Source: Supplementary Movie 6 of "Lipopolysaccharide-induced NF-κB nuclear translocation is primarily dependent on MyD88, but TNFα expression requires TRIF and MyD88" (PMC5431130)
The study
The authors stimulate immortalised mouse bone-marrow-derived macrophages with lipopolysaccharide (LPS) and follow single cells, comparing wild-type cells with cells lacking the TLR4 signalling adaptors TRIF, MyD88 or both. The lines carry EGFP-tagged p65 (NF-κB) and mCherry driven by a TNFα promoter.

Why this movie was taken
The label TKO means TRIF-/- cells. This appears to be the transmitted-light (bright-field) channel accompanying the EGFP and mCherry movies of LPS-treated TKO cells (500 ng/mL LPS); the caption does not say so, and the pairing is inferred from file order and the grey image. No fluorescent reporter is visible here. Bright-field images were used to outline cell bodies for automated measurement, which works only on cells that stay separate from others. Single panel; 40× objective, one image every 3 min for about 15 h, with imaging begun immediately after adding LPS; printed clock 0 to 897 min. No scale bar.

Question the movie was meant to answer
Where are the cell bodies over time, and what do the shape, position, contacts and number of TRIF-deficient macrophages do during LPS exposure?

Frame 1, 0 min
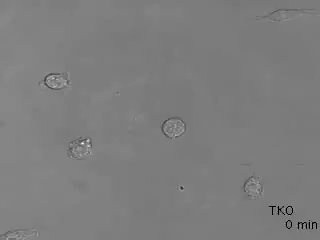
These are macrophages, innate immune cells that sense bacterial LPS through TLR4, with help from CD14 and MD-2. In macrophages generally, surface TLR4 signals through MyD88 for fast NF-κB and MAP-kinase activation. Receptor taken into endosomes signals through TRIF, which sustains NF-κB and drives IRF3 and interferon-β. These TRIF-/- cells should keep only the MyD88 arm, so the experiment asks what that arm can do alone. Here we can follow only the cell bodies, by refractive contrast; p65 and TNFα-promoter activity are not visible.

LPS has just been added, so this frame is effectively the resting state: receptor signalling has had no time to remodel the cells, although macrophages ruffle within minutes without any stimulus. The population is sparse, with six cells and no contacts, which suits single-cell outlining. Shape already varies. Three compact cells carry ruffled or spiky margins and granular cytoplasm, probably vesicles and active membrane. Two cells cut by the field edges are stretched thin, so they are adherent and polarised. The central cell is smooth and nearly spherical, with a sharp rim and almost no protrusions. It is probably rounded for mitosis: in the matching EGFP-p65 movie its adherent neighbours have clear dark nuclei, while p65 fills this cell with no such nucleus, as expected after nuclear-envelope breakdown. This diversity before any response means later shapes must be judged against each cell's own start.

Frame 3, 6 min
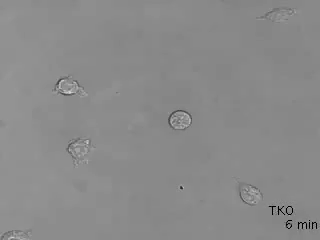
The macrophages are rebuilding their edges within single 3-minute intervals. This pace fits rapid turnover of existing actin and adhesions, without new gene expression. One left-hand cell advances steadily with a protrusion ahead of it, while its neighbour stays in place and pushes out fresh ruffles. The lower-right cell loses its ruffled margin and becomes a smooth teardrop with a thin tail, probably a retraction fibre. The upper-right cell keeps its long process at 3 min but has withdrawn it by 6 min, probably by releasing its adhesions and contracting with myosin.

The round cell shifts by over a third of its diameter while a nearby speck stays put, so this is not stage drift. A rounded cell with no protrusions holds the substrate weakly, as mitotic cells do, so passive displacement is more likely than crawling. Without untreated cells, basal motility cannot be separated from early LPS signalling.

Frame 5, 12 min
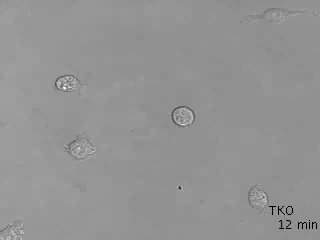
The macrophages keep switching between spread and contracted states, and each cell does so on its own schedule. The upper-right cell reverses its earlier retraction: opposite processes reach out by 9 min and lengthen further by 12 min, roughly doubling its span while its body loses contrast. It is probably flattening as actin pushes both ends out and new adhesions hold them.

The upper-left cell goes the other way. Angular and ruffled with a tail at 9 min, it is a smooth oval by 12 min, with only a faint trace of the tail and bright vesicles inside. Some may be macropinosomes formed as ruffles closed, but bright-field cannot show uptake. It makes almost no net progress, so its earlier advance has stalled. Its lower neighbour redistributes ruffles and spikes around its margin, and the lower-right cell regrows ruffles after its teardrop phase, so that smoothing was temporary.

The central cell remains round and drifts slightly, with no cleavage furrow. Opposite changes in neighbouring cells argue against a uniform LPS-driven shape response so far.

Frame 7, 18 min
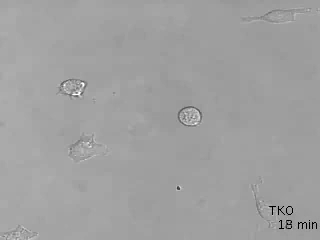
Several macrophages are now flattening onto the substrate, probably as branched actin pushes out thin lamellae and new adhesions hold them. The lower-left cell changes from a spiky dome to an angular sheet with a broad lamella. The lower-right cell goes from oval to a thin, elongated form with a long, smoothly curved edge, though the label hides part of it. The cell at the lower-left border pushes further into view, and the upper-right cell stays stretched with a low-contrast body. The round cell and speck remain sharp, so defocus alone does not explain the fading.

The upper-left cell extends a ruffled lobe by 15 min, then partly withdraws it and recompacts slightly further along, leaving bright ruffles at its front. The central cell shifts again without spreading or dividing.

Spreading is now more widespread than I judged at 12 min. Early TLR4-MyD88 signalling could contribute: in wild-type immortalised macrophages LPS induces spreading through NF-κB and MARCKS, though over hours (PMC13492044). But in the companion movie, cells lacking both MyD88 and TRIF also spread within the first half hour, so settling after handling or spontaneous cycling is an equally good explanation.

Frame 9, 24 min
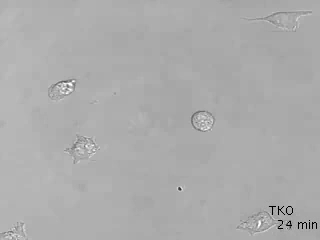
The flattening I saw at 18 min does not last, so it was probably one phase of the macrophages' spread-and-contract cycle and not a lasting LPS response. The lower-left cell withdraws its broad lamella by 21 min and is a granular, spiked star by 24 min. Its spikes are probably retraction fibres still anchored at old adhesions, though new filopodia would look alike. The lower-right cell pulls its long arc into an oval, then spreads again along a different axis, apparently resetting its polarity. The border cell draws back its pointed edge and raises a ruffled process. Only the upper-right cell keeps spreading, adding a lamella beside its body while its tail thins.

The upper-left cell now moves away from its bright ruffles with a smooth margin leading, so the side I called its front at 18 min has become the rear. The central cell shifts about half a diameter in steady steps, still round and unfurrowed, as expected of a rounded, weakly held cell waiting to divide.

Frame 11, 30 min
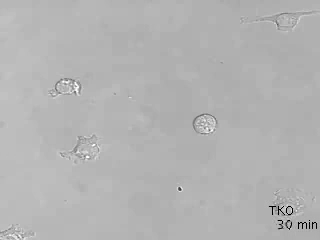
The lower-right macrophage makes the fastest swing so far: it contracts into a compact oval by 27 min, then by 30 min is a faint, granular, ragged-edged sheet further up. Rapid actin-driven spreading would thin the body this way, but a lysing cell could also look pale, so renewed edge movement is needed to tell them apart.

The upper-right cell withdraws its lamella by 27 min, becoming a spindle, then lengthens its processes. One ends in a small ruffled tip, probably a new adhesion site. The lower-left cell loses many of its spikes, sends out a process and flattens again; the border cell also extends outward.

The upper-left cell shifts back toward its ruffles, so the "rear" I named at 24 min was not a stable polarity; it then regrows a lobe on the opposite side. The central cell still drifts without spreading.

The matching EGFP-p65 movie shows these same cells responding to LPS now: p65 begins to fill nuclei of the two left-hand cells and the upper-right cell at about 12-18 min and is clearly nuclear by 30 min. MyD88 is therefore enough for entry here, yet the bright-field shapes give no sign of it.

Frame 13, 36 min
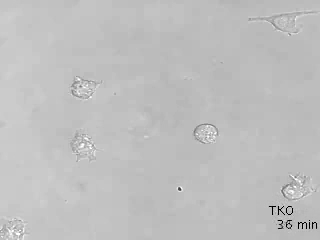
The lower-right macrophage is alive and crawling, not lysing as I allowed at 30 min. By 33 min its pale sheet has a ragged leading lamella and a curved rear, and by 36 min it has gathered into a compact body shifted up the field, with ruffles and spikes still on the advancing side. Actin probably extended the sheet, then myosin contraction drew the body after it.

The upper-left cell loses its lobe, then moves about half a body length toward its lower-left neighbour's column, extending a pointed process; the two remain apart. That neighbour briefly forms a smooth fan at 33 min, then draws in its process and contracts into a spiky dome by 36 min. The upper-right cell widens a lamella from its body while one process shortens and loses its ruffled tip, so any adhesion there was brief.

The central cell keeps drifting, now slightly oval with an uneven patch of rim. Cell number is unchanged, and the cycles remain unsynchronised.

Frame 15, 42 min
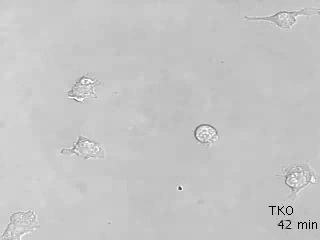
The lower-right macrophage is keeping a front and rear as it crawls. It moves further in the direction noted at 36 min, with ruffles on the leading side and, by 42 min, a tapered tail behind, probably actin pushing in front while myosin retracts the rear.

The border cell advances too: it thins to a pale, ragged sheet at 39 min, then regains a defined body further into view with ruffles at its leading edge. The upper-right cell pulls in its body lamella and becomes a spindle, while one process broadens into a small sheet. The upper-left cell raises bright ruffles at opposite ends and goes nowhere, as expected when two fronts compete. Its lower neighbour flattens and extends a blunt-tipped process.

The central cell's irregular rim smooths at 39 min, then returns at 42 min as a bumpy patch, either early ruffling or blebbing. Its steady drift has stopped. A shared LPS-driven shape change is still not evident.

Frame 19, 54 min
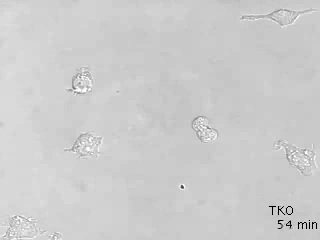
The central macrophage is dividing, so its rounding from the start was mitotic. Between 42 and 45 min it goes from a single sphere to two lobes, as expected when an actomyosin ring pinches the cell at its equator. By 48 min a deep cleft separates two smaller round bodies. They press together at 51 min and are still joined or touching at a narrow waist at 54 min, so abscission cannot be judged. The bumpy patch at 42 min lay where one daughter formed, and was probably polar blebbing as cortical tension shifted. Already round when LPS arrived, this cell had probably committed to division beforehand. The touching daughters will be harder to outline separately.

The lower-right macrophage loses its tail by 48 min, becomes spiky, then extends a ruffle-tipped process by 54 min. The upper-right cell flattens, while the upper-left one compacts. A small ruffled piece appears beside the border cell, either its process or an arriving cell.

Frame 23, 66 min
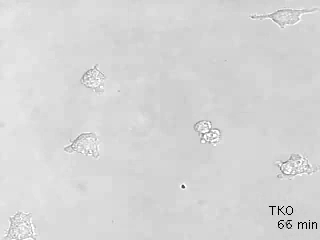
The two daughter cells are starting to regain surface activity after division, though they have not respread. The lower one has a ragged margin at 57 min, rounds again by 60, and carries several small bulges by 66, either blebs or early ruffles as cortical tension relaxes and adhesion resumes. The pair still touch about 20 minutes after cleavage. In other cells an intercellular bridge often lasts longer than that, so abscission may be incomplete.

The upper-left macrophage pushes out smooth lobes at opposite ends, then contracts into a near-sphere at 60 min. It grows processes again by 63, so this rounding is contractility, not mitosis. Its lower neighbour swaps spikes for a smooth-edged fan, probably as branched actin fills a lamella. The lower-right cell extends a pale lobe at 60 min and draws its body toward it. The upper-right cell changes least, keeping its spindle.

The small ruffled piece beside the border cell is gone by 57 min, fitting a withdrawn process or a cell leaving the field. The cells still show no shared shape change.

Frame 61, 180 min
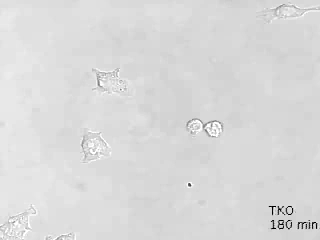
The attached macrophages on the left are settling into a flatter, more anchored form, so my view that no shape change is shared needs softening. From about 105-123 min both left-hand cells, and often the border cell, are angular sheets with concave edges between pointed corners. Adhesions probably hold the corners while actomyosin pulls the edges inward. The upper-left cell's outline covers about 40% more area than in the first hour, and it shifts about half as far per frame; the lower cell gains less. By 180 min the lower one is thin enough to show its centre, and the upper one spreads a granular lobe. MyD88-driven gene expression has had time to contribute, but some companion-movie cells lacking both MyD88 and TRIF also enlarge and slow over hours, so this settling need not be a TLR4 response. The upper-right cell stays a spindle.

The daughters remain round and paired over two hours after cleavage, pivoting about a narrow junction that could be a persistent bridge or simple adhesion. Such slow respreading suggests weak attachment. One daughter repeatedly turns smooth and bright, near 105, 123, 156-159 and 174-177 min, probably rounding up and lifting each time before ruffling again.

The lower-right cell crawls out, trailing a broad-tipped process at 105 min; another appears at the lower edge by 129 min. These changes in number are migration.

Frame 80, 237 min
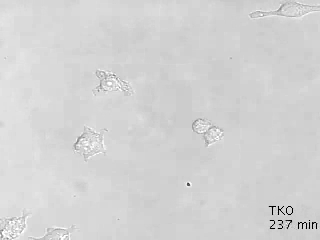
One of the two daughter macrophages tries to attach, about three hours after cleavage. The pair pivots around its contact as compact, round bodies until 210 min. Both are paler and ragged at 219 min, round up again, and by 228 min one pushes out a pointed process that becomes an angular corner by 237 min. Actin protrusion and new adhesion are probably pulling at this daughter, while its sister still lacks anchored corners; whether real spreading follows is open. They remain in contact, so bridge and simple adhesion still cannot be told apart.

The lower-left cell weakens my claim of settling: it pulls up into a dome at 210 and 228 min, then spreads again, ending as a pointed star. The upper-left cell keeps its angular corners and largely stays put, its granular lobe narrowing into ruffled arms by 237 min. The upper-right spindle ends with a longer, blunt-tipped process, and the lower-edge cell moves further into view. Prolonged MyD88 signalling could support this anchoring, but cycling continues and no synchronous response appears.

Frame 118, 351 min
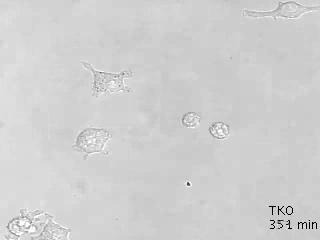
The sister macrophages finally separate, more than 3.5 hours after cleavage. They still touch at 258 min, with a point on the outer side of one, are apart by 264 and a cell diameter apart by 276 min. Outward traction probably broke a residual bridge or cell-cell adhesion, though abscission itself was not resolved. They then become compact and granular again and drift slightly closer, so they gained enough traction to part, but not a lasting spread shape.

The upper-left cell remains anchored, extending opposing processes by 333 min and becoming a thin, four-cornered sheet by 351. Its lower neighbour domes at 276 min, leaving probable retraction fibres, then flattens again. The upper-right cell keeps its spindle form.

The lower-edge cell moves in and spreads as the border cell contracts around large bright rounded structures. These are unlikely to be large vacuoles, because the matching EGFP-p65 movie shows no p65-free hole there besides the nucleus; refraction by a domed, ruffled body is a better guess. By 351 min a thin lamella fills the gap between the two cells, apparently bringing them into contact or overlap and making separate outlines harder. TRIF-deficient cells can clearly still spread and crawl, but LPS dependence remains unproven.

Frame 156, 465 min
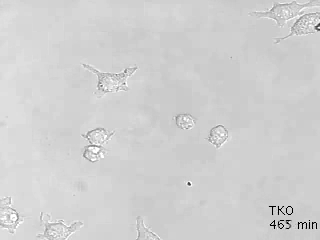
A second macrophage divides, about seven hours into LPS exposure, so losing TRIF does not stop these cells entering and finishing cleavage during stimulation. The lower-left cell still has anchored points at 369 min, but by 390 min has released them and become a sphere, probably as mitotic cortical tension rises and adhesions disassemble. The matching EGFP-p65 movie shows p65 flooding its nucleus between 369 and 378 min, which fits nuclear-envelope breakdown. The cell is sharp-rimmed and slightly oval at 408 min, furrows at 420 and is cleaved by 426. Unlike the central cell, it therefore entered mitosis hours after LPS was added.

Its daughters stay in contact, and the upper one bears pointed processes by 465 min, within an hour of cleavage; whether that attachment lasts is open. The first pair remains compact, with only short corners, nearly seven hours after dividing.

The upper-right cell broadens from its spindle into a multi-cornered form as a neighbour enters beside it, carrying a dark body that could be engulfed or merely attached. Another cell crawls in from below. The border and lower-edge cells part and touch again by ruffles, so their contact is temporary. One division plus migration explains the higher count.

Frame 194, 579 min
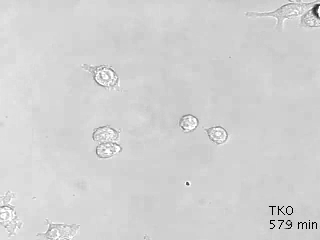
The upper-left macrophage gives up the multi-cornered spread form it had held for hours. Its corners withdraw one after another from about 490 min and the body gathers into a dome by 540, leaving one main process still attached at 579. Probably its adhesions are turning over while myosin contracts the cortex. A ringed bright centre appears from 492 min; in the matching EGFP-p65 movie it lies over the p65-free nucleus, so it is probably the nucleus seen through a lens-like dome, and an intact nucleus at 540 argues against mitotic rounding then.

The second pair of daughters separates and rejoins. A clear gap opens between them at about 483-489 min, an hour after cleavage, and closes by 501, so cytokinesis is probably complete and their contact is reversible adhesion. The upper one also loses its pointed processes, and both are compact and pressed together at 579, more than 2.5 hours after cleavage. One of the older sisters points a short process toward the other, without contact.

The cell with the dark body pulls in a broad-tipped process between 504 and 522 min and rounds beside it; uptake remains unproven. The upper-right and lower-left border cells stay spread, and the crawling lower cell nearly leaves. Prolonged LPS exposure still produces no uniform shape.

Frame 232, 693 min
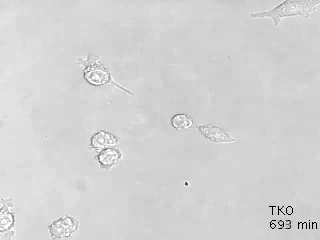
One of the first two sister macrophages finally takes an elongated, attached shape, more than nine hours after cleavage. The sisters touch again at 597 min and are linked by a short process at 618. One is already tapered at 615; by 636 they are apart, and it lengthens into a pale spindle by 693, probably flattening as adhesions hold both ends. Its twin stays compact, so shared age and LPS exposure do not dictate shape.

The upper-left cell re-extends without dividing, growing an opposite process by 588 min. By 693 its body has shifted toward a branched, ruffled end, while the other process has thinned into a straight tail, probably still anchored behind it. The bright ringed centre over its nucleus persists.

The second pair parts again at 636-639 min, when one daughter briefly bulges, but presses together again and remains compact about 4.5 hours after cleavage. The lower border cell stays spread until 675, then contracts into a ruffled dome. The cell with the dark body leaves the field, so engulfment stays unresolved.

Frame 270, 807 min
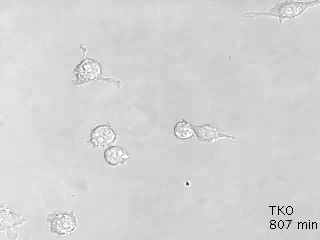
The first sister macrophages, apart at 693 min, come back into contact, so separation and re-contact look reversible even 12 hours after cleavage. The spindle-shaped sister shortens and points a process at its twin, reaches it around 732 min, lets go by 741 and re-attaches by 753. It is broadly pressed against its twin at 807 while a tapered tail holds the far side. The twin stays compact. This looks like renewed adhesion, not an old bridge.

The second pair parts once more, with a clear gap at 732 min, then touches again by 750. Their long pairing therefore probably reflects repeated cell-cell adhesion or weak traction between fully divided cells.

The upper-left cell's straight tail becomes active: it swells near the body at 711, thickens and gains a ruffled tip, while another process extends upward, leaving three competing corners and little net travel. The left border cell flattens into a ragged sheet; its neighbour spreads, then rounds again by 807. Cell number holds, and behaviour remains unsynchronised.

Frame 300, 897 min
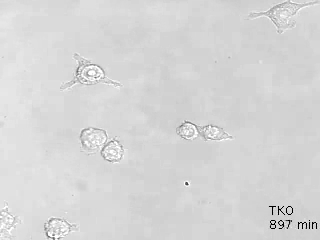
The TRIF-deficient macrophages end nearly 15 hours of LPS exposure alive, adherent and still remodelling, with no death seen among the cells that stay in view. The upper-left cell settles its contest between corners into a three-point anchor. Its upward process is gone at 822 min, a looped lamella forms there by 837, and the three arms persist to 897, probably as actin renews protrusions and adhesions hold their tips. Its body domes up around the same ringed bright centre it has shown whenever it domes, probably the nucleus seen through a thick cell. It now moves about a quarter as far per frame as in the first hour.

The second pair parts around 825-828 and 849-852 min and touches again each time, supporting reversible contact after completed cytokinesis. The first pair narrows to a thin link at 870, then presses together again as the tapered sister shortens. The upper-right cell adds a broad third corner, while the lower-edge cell spreads and recontracts.

Two divisions, migration and unsynchronised cycling show that TRIF is not essential for these activities. Cells lacking both adaptors also change shape, crawl and divide in their companion movie, so none of this can be credited to LPS.

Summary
Macrophages detect LPS through TLR4. Without TRIF, these cells should signal mainly through MyD88, though no signalling is visible here. The matching EGFP-p65 movie shows the same cells: p65 enters nuclei of the attached cells from about 12-18 min and has left the two left-hand nuclei by about 70 min. Shape depends on actin pushing the edge out, adhesions holding it and myosin pulling it back. From 0 to 66 min each cell spreads, ruffles and contracts on its own schedule, often within one 3-minute interval. The lower-right cell crawls and later leaves, while others enter.

The central cell, already mitotic at 0 min, cleaves by 45 min. From about 105 min several cells hold angular, anchored shapes for longer, but none permanently: the upper-left cell covers about 40% more area than at the start, keeps its corners until about 490 min, gathers into a dome, then rebuilds three arms by 897, slowing throughout. The lower-left cell rounds by 390 min, furrows at 420 and cleaves by 426. Both daughter pairs stay mostly compact and repeatedly part and touch. One first-pair sister becomes a spindle by 693 min, then shortens. Six cells in view at the start become eight.

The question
The movie answers the descriptive question well and the LPS question only partly. Cell bodies can be followed from 0 to 897 min, except at the field edges and under the label. Shapes vary without synchrony (24, 66, 465 and 897 min), even while p65 enters and leaves nuclei. Number changes through two divisions (42-48 and 417-426 min) and migration, and no death is seen among cells that stay in view. Most cells remain separate, but both daughter pairs touch at 897 min, which would hinder automated outlining. TRIF is not essential for spreading, crawling or division. LPS causes spreading of wild-type immortalised macrophages through NF-κB in other work (PMC13492044). But in the companion movie some cells lacking both MyD88 and TRIF also spread, then slow over hours, so the trend seen here need not come from TLR4. An LPS or TRIF effect needs untreated cells and many fields.

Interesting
First, the lower-left cell enters mitosis and divides about seven hours into LPS. In human macrophages, LPS can cause G0 arrest through TRIF without needing interferon, TBK1 or MyD88 (PMC7109521), so losing TRIF might permit division. The companion movies fit, with at least two divisions in cells lacking both adaptors and no completed one seen in wild type, but each is a single small field. The division is certain; the cause is a guess, and immortalised cells may differ. Count divisions in all genotypes with and without LPS, and block the interferon receptor to test whether interferon matters.

Second, daughters stay compact for hours, and sisters part and touch again: the second pair first separates only an hour after cleavage (483-489 min), the first pair after 3.6 hours (264 min). One first-pair sister elongates while its twin does not. The behaviour is clear in both pairs; weak adhesion or mutual attraction is speculative. Label membranes, midbodies and focal adhesions, and compare with unrelated cells that meet by chance.

Third, a ringed bright centre appears whenever the upper-left cell domes (from 492 min). It overlies the p65-free nucleus in the companion movie at 492-549 and 693 min, so it is probably the nucleus, brightened by lensing. Bright rounded structures in the border cell (351 min) have no matching p65-free hole beyond the nucleus, which makes large vacuoles unlikely; small macropinosomes remain possible. Confidence is moderate for the nucleus and low for the rest. Test with a nuclear dye and fluorescent dextran.

